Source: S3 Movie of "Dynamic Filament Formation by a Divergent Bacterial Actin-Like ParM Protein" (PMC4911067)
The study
The authors put parts of the parMRC partitioning system of the Staphylococcus aureus plasmid pSK41 into a different host, the rod-shaped bacterium E. coli (DH5α). ParM is an actin-like protein, ParR a DNA-binding protein, and parC the DNA site that ParR binds. They use live fluorescence imaging and photobleaching to study ParM polymers.

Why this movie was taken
It is the photobleaching test on cells making ParM-YFP alone (plasmid pSK9026), without ParR and parC. Green is ParM-YFP; the bright lines are ParM-YFP polymers, probably bundles. Cell outlines are not shown. Chosen regions were bleached with five laser lines at full power; they are not marked in the frames. Single panel, confocal, one image every 7.6 s; the printed clock runs from 0.0 to 205.2 (seconds, from the stated interval). In the paper's matching figure the first image is before bleaching; the exact bleach time in this movie is not stated. No scale bar.

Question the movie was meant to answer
Does fluorescence in the bleached regions change over about three minutes when ParM-YFP is expressed without ParR and parC?

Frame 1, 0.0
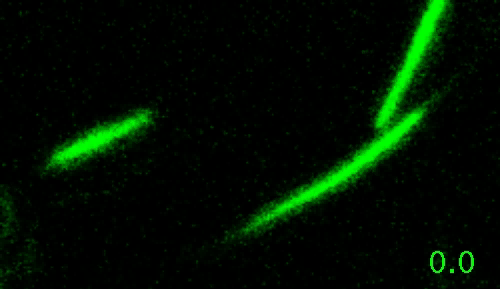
These E. coli cells are assembling a foreign actin-like protein, ParM-YFP, into long polymers without the partners it normally works with. In the intact pSK41 system, ParR binds parC on the plasmid, and this complex is thought to engage ParM filaments so that their growth moves plasmid copies apart. Here ParM has no plasmid cargo to capture, so any polymer reflects self-assembly.

Three ParM-YFP polymers are in view: a short straight one, a long gently curved one with dimming ends, and a third that leaves the field. Each is bright and unbroken, with no dark gap, so this fits the state before bleaching. They are probably bundles of many filaments, and the dimming tips could mean fewer filaments there or ends leaving the focal plane. Little signal lies outside them, suggesting that much of the ParM is polymerised, though a dim free pool could be missed. A faint diffuse patch at the field's edge may be a cell without a bundle in focus.

Bleaching will destroy YFP fluorescence in chosen stretches while leaving ParM in place. Subunit exchange with unbleached ParM, or new filaments joining, would refill a gap; a stable bundle would keep it. Sliding would instead shift or blur it.

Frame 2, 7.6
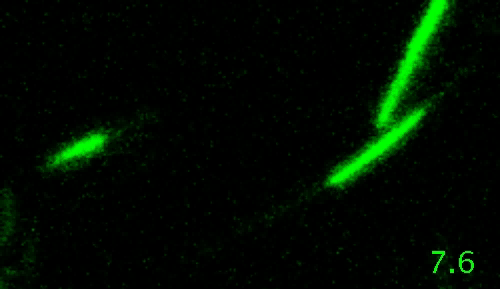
The laser has now destroyed most of the YFP signal in one half of two ParM-YFP polymers, the short one and the long curved one, leaving them presumably still assembled but split into bright and dark halves. Each lost about half its bright length within one 7.6 s interval, while the third polymer is unchanged and serves as an unbleached reference. Fast depolymerisation could also shorten a bundle, but a faint trace still follows each original path, which fits bleached ParM remaining in place with a little surviving YFP.

The bleached stretches include one end of each polymer, so they are not gaps flanked by signal on both sides. Labelled ParM can therefore arrive only from the bright half or from the cytosol. The bright halves hold their positions and stop abruptly at the bleach edge, so little ParM has moved along the bundles so far. Bleaching probably also darkened some free ParM, which could limit any refilling.

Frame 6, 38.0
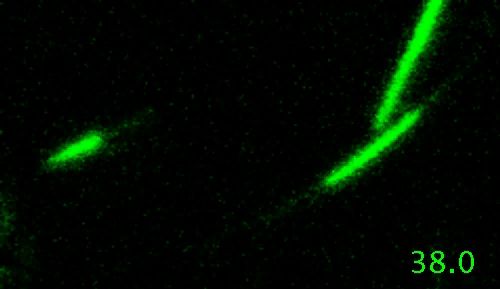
Over these 30 s, the two bleached ParM-YFP bundles show no clear exchange of subunits: their darkened halves stay dark, and the faint trace along them changes no more than it flickers between images. Free ParM-YFP is therefore not rebuilding these stretches quickly, although the free pool may be too small or too bleached to show slow exchange.

The boundary between bright and dark ParM also stays sharp and nearly fixed within each bundle. Treadmilling or filaments sliding past each other would have moved or smeared it. The small shift of the long bundle is shared by its unbleached neighbour, which fits drift rather than ParM movement. Because that neighbour stays bright, imaging itself is not erasing a large recovery.

Filaments of the related R1 ParM are unstable in the presence of ATP and collapse after hydrolysis unless ParR-parC caps them (PMC5539076), so persistence here without those partners is notable. Lateral pairing could help, since paired antiparallel R1 filaments stabilise each other's ends (PMC3794156). The YFP tag alone is an unlikely cause: in the companion movie with ParR and parC, the same fusion refills its bleached stretch within one to two minutes.

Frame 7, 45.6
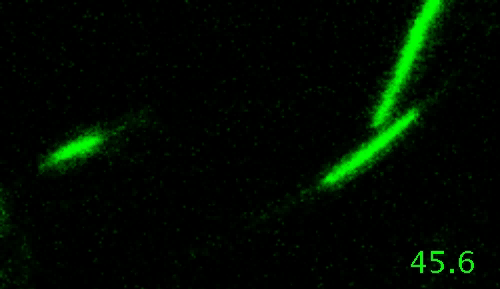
The bleached ParM-YFP bundles still show no measurable subunit exchange about 40 s after the laser hit. The darkened halves of both remain as faint traces, and the bright-dark boundary has neither filled in nor spread. The displacement of the long bundle is again shared by its unbleached neighbour, so it says nothing about ParM moving along the filaments.

The short bundle's unbleached tip seems to reach farther, but this is the same drift, which happens to run outward at that end. Once the shared shift is allowed for, the bright half is no longer and its tip no brighter than at 38.0 s, so ParM is not visibly adding there. Growth at that free end would in any case not renew the bleached stretch. Most subunits in these stretches are therefore probably locked in place on this timescale, though a scarce or partly bleached free pool could still hide slow exchange.

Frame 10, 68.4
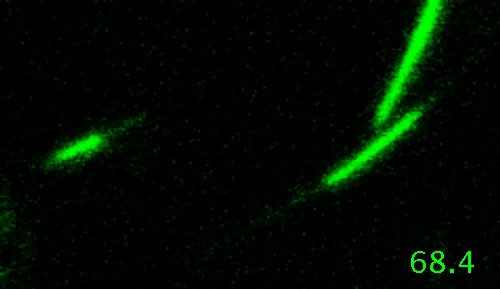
The bleached ParM-YFP bundles still show no subunit exchange about a minute after the laser hit. The dark half of the long bundle brightens faintly and then fades again, and that of the short bundle alternates between a thin line and a softer streak. These swings come and go without building up, as expected if the bundles rock slightly through the focal plane, whereas incorporation of fluorescent ParM should accumulate.

The short bundle's unbleached tip looks pulled in compared with 45.6 s. Most of that is shared drift swinging back, with a slightly dimmer tip in this image, so it shows neither growth nor clear shrinkage. Both bright-dark boundaries remain sharp, and the long bundle's small shift is again shared by its unbleached neighbour, giving no sign of treadmilling or internal sliding. Lateral contacts between filaments probably hold most ParM in place, although slow exchange with a scarce free pool remains possible.

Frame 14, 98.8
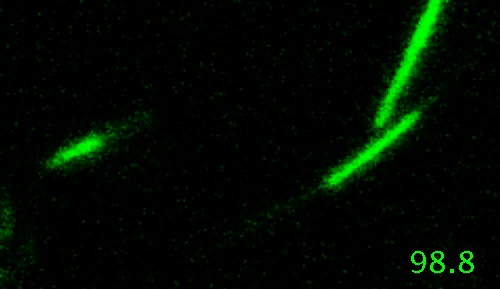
The ParM-YFP bundles remain essentially static about 90 s after bleaching, with neither darkened half regaining appreciable signal. In the long bundle the bleached half is still a faint trace, no stronger than before, and the bright half keeps its length and its abrupt edge. ParM is therefore neither being replaced quickly nor moving visibly along the bundle.

The short bundle's bleached half has changed from a thin line to a wider, softer streak that persists over several images. It holds about 15% of its starting signal, against 11-14% in the first 30 s after bleaching. A little labelled ParM joining along its sides could do this, but a tilt or focus change is also possible, and the gain is far short of the unbleached half. Its unbleached tip again looks a little sharper and more tapered, but it has not advanced steadily, so this is not evidence of growth.

With no ParR-parC present, self-assembled ParM thus appears to persist as a stable bundle, although very slow exchange is still not excluded.

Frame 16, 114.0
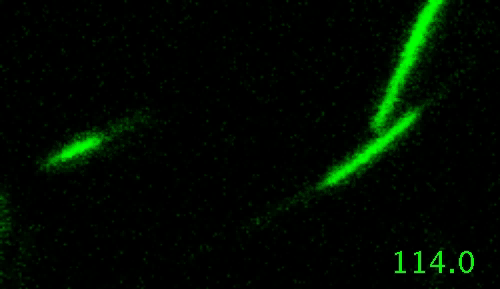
The ParM-YFP bundles are still renewing few, if any, of their subunits about 105 s after bleaching. The long bundle's darkened half stays a faint trace at about 7% of its starting signal. The short bundle's has crept up to about 17%, from roughly 13% in the first 30 s, although its own bright half has meanwhile dimmed slightly. A little labelled ParM may have joined. Tilt, or some YFP returning from a reversible dark state (known for such tags, PMC4169462), could do the same, though the long bundle shows no such rise.

The long bundle's bright half looks more tapered at the bleach edge in this image, but the boundary itself has not moved. A slight tilt is therefore likelier than labelled filaments sliding into the bleached stretch. Both bleached bundles, their unbleached neighbour and the diffuse patch shift the same way, so the short bundle's apparent tip advance is drift rather than ParM addition.

The unbleached bundle's lower end lies as close to the long bundle as it did at the start, so it is neither growing toward it nor joining it.

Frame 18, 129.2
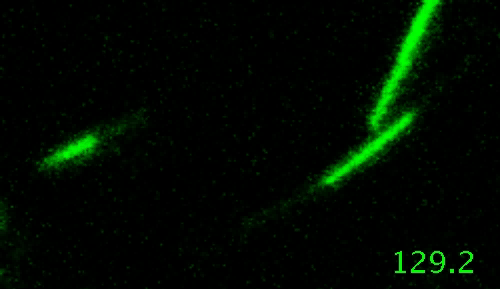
The ParM-YFP bundles still show no clear subunit exchange about two minutes after bleaching: the darkened half of the long bundle remains a faint trace, and that of the short bundle a weak streak that has dropped back slightly from its level at 114.0 s. Steady incorporation of labelled ParM should have kept adding to it.

The long bundle's bright-dark boundary has not advanced once the shared drift is allowed for, so labelled filaments are not sliding into the bleached stretch. The stretch of bright half just beside it now looks dimmer relative to the middle of that half. A few filaments could have been lost there, but a small tilt or focus change is the simpler explanation. The dim extension beyond the long bundle's unbleached tip also fades, which could be loss of a few filaments but more likely has the same cause.

The unbleached neighbour still nearly meets the long bundle without aligning along it, so there is no sign that the two are zipping together.

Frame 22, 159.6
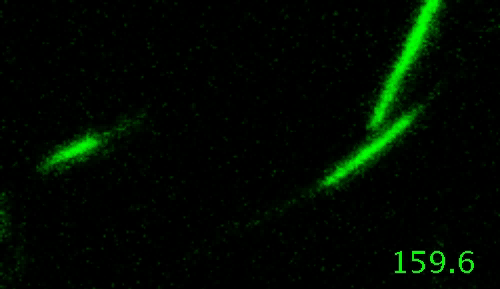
The ParM-YFP bundles remain assembled and still show no clear subunit exchange about 150 s after bleaching. The unbleached neighbour has dimmed by about 15% since 7.6 s and the two bright halves by about 20%, a shared slow fading best explained by repeated imaging. The long bundle's dark half, now only a thin trace, has weakened by a similar amount. In the short bundle the dark half swings between stronger and weaker images and narrows back toward a thin line, with no net gain since 114.0 s, so continued joining of labelled ParM along its sides is unlikely.

The dim extension beyond the long bundle's unbleached tip has flickered back along its old path, weaker than early on. Its fading at 129.2 s was therefore probably not outright filament loss, although slow loss or regrowth cannot be ruled out. Both bleach edges hold their places, so labelled filaments are not visibly sliding into the dark stretches. The unbleached neighbour stays close to the long bundle without aligning along it, so proximity alone is not making these bundles merge.

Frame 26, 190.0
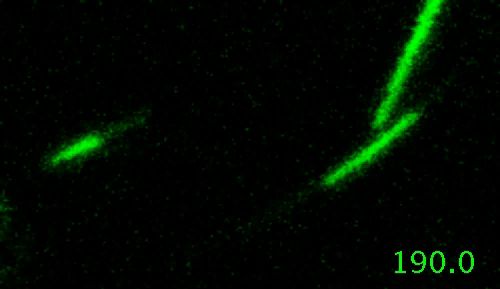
About three minutes after bleaching, the ParM-YFP bundles are still keeping their original subunits in place, and little, if any, labelled ParM has entered either darkened half. The short bundle's dark half alternates between a soft streak and a thin line, ending slightly clearer than at 159.6 s. This stays within its earlier swings and at about a seventh of the bright half, so a trace of exchange is possible but substantial recovery is not. The long bundle's dark half remains faint and has spread into a softer trace, more like a focus change than new ParM.

The bright-dark boundaries move only with the drift shared by the unbleached neighbour, arguing against treadmilling or sliding. The dim extension at the long bundle's unbleached tip now stays at about half its brightness just after bleaching. That is a steeper loss than the bright half's, so filaments may be slowly leaving this thin end, but focus and the compressed brightness of the thick parts could exaggerate the difference. Lateral contacts may stabilise these polymers, but bleaching alone cannot show it.

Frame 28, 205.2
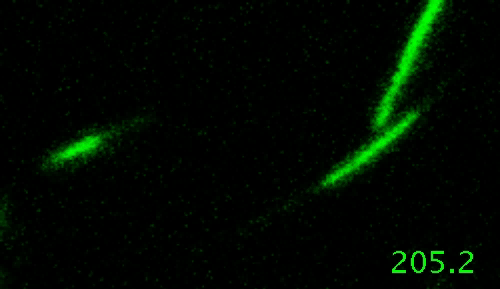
The ParM-YFP bundles end the movie with their subunits still essentially in place: about 200 s after bleaching, neither darkened half has recovered appreciably. The short bundle's dark half is fainter than at 190.0 s, at about 12% of its starting signal, so its slightly clearer signal then was a passing swing rather than the start of exchange. The long bundle's dark half is still a sparse trace on its original path, at about 4%.

The long bundle's bright half remains weaker next to the bleach edge, as it has since about 129 s, but the boundary has not advanced. Labelled filaments sliding outward would have carried it into the dark stretch. The unbleached neighbour has dimmed by about a fifth, so part of the bright halves' weakening is imaging loss.

For these two bundles, then, ParM assembled without ParR-parC shows little turnover over three minutes. Lateral bundling may trap the subunits, and a depleted free pool or laser damage could contribute. Whether ParR-parC would make them more dynamic cannot be judged from these cells.

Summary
ParM, an actin-like protein, polymerises by itself; in the intact pSK41 system, ParR bound to parC is thought to couple these filaments to plasmid movement. Here E. coli makes ParM-YFP without ParR or parC, and it still assembles long polymers, probably bundles. Three were continuous at 0.0 s. By 7.6 s the laser had darkened nearly half of two of them, each stretch including one end, to about 6% (long bundle) and 11% (short bundle) of their starting signal. The third was spared and serves as the reference. Until 205.2 s both dark halves remained faint traces on their original paths, so the bleached ParM probably stayed assembled. The bright-dark boundaries moved only with drift shared by the reference, giving no sign of treadmilling or large-scale sliding. All bright parts faded slowly, by about a fifth to a quarter, mostly through imaging. The part of the long bundle's bright half beside the bleach edge grew relatively weaker from about 129 s, and the thin extension at its other tip lost about half its signal; tilt and focus are likely causes, slow loss of filaments a possible one. ParM subunits therefore turned over little. R1 ParM behaves differently: its filaments collapse unless ParR-parC caps them (PMC5539076). Lateral contacts may hold the pSK41 filaments together here.

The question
No appreciable recovery occurred in either bleached region. The long bundle's dark half averaged about 7% of its starting signal in the first 30 s after bleaching and 5% in the last 40 s, falling along with its bright half. The short bundle's averaged about 13% and then 15%, peaking near 18% and ending at 12%. The reference lost only about a fifth of its signal, so imaging did not hide a large recovery. The movie answers clearly for large recovery in these two bundles over about 200 s. It answers only partly whether ParM is intrinsically static: a small or bleached free pool could hide slow exchange. It cannot itself show what ParR-parC changes, but in the companion movie with both, the same fusion refills its bleached stretch and matches the fading unbleached stretch within about 90 s. The YFP tag alone therefore does not freeze ParM.

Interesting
1. The bleach edges stay fixed to within about 1-2% of each bundle's length (7.6–205.2 s). Filaments within a bundle may be crosslinked or packed too tightly to slide. I am fairly confident that there is no large movement, less so about the cause: AlfA and AlpC are thought to bundle too, yet their filaments may slide along each other (PMC5539076). Bleaching a narrow central band, with faster imaging and a sparsely labelled tag, would test this.

2. The short bundle's dark half gains slightly by 114.0 s and then stops, while the long bundle's does not gain. A little labelled ParM may have joined. Tilt, or YFP returning from a reversible dark state (PMC4169462), is also possible, though the second should affect both bundles. Confidence is low. Z-stacks, and the same bleach on fixed cells, would separate these.

3. The long bundle is curved and keeps its curve after bleaching, and its neighbour's tip lies close throughout without merging. The cell envelope may bend the bundle, and a membrane may separate the two, perhaps because they lie in different cells. This is a guess, since outlines are invisible. Membrane staining, followed by gentle lysis to see whether the bundle straightens, would test it.

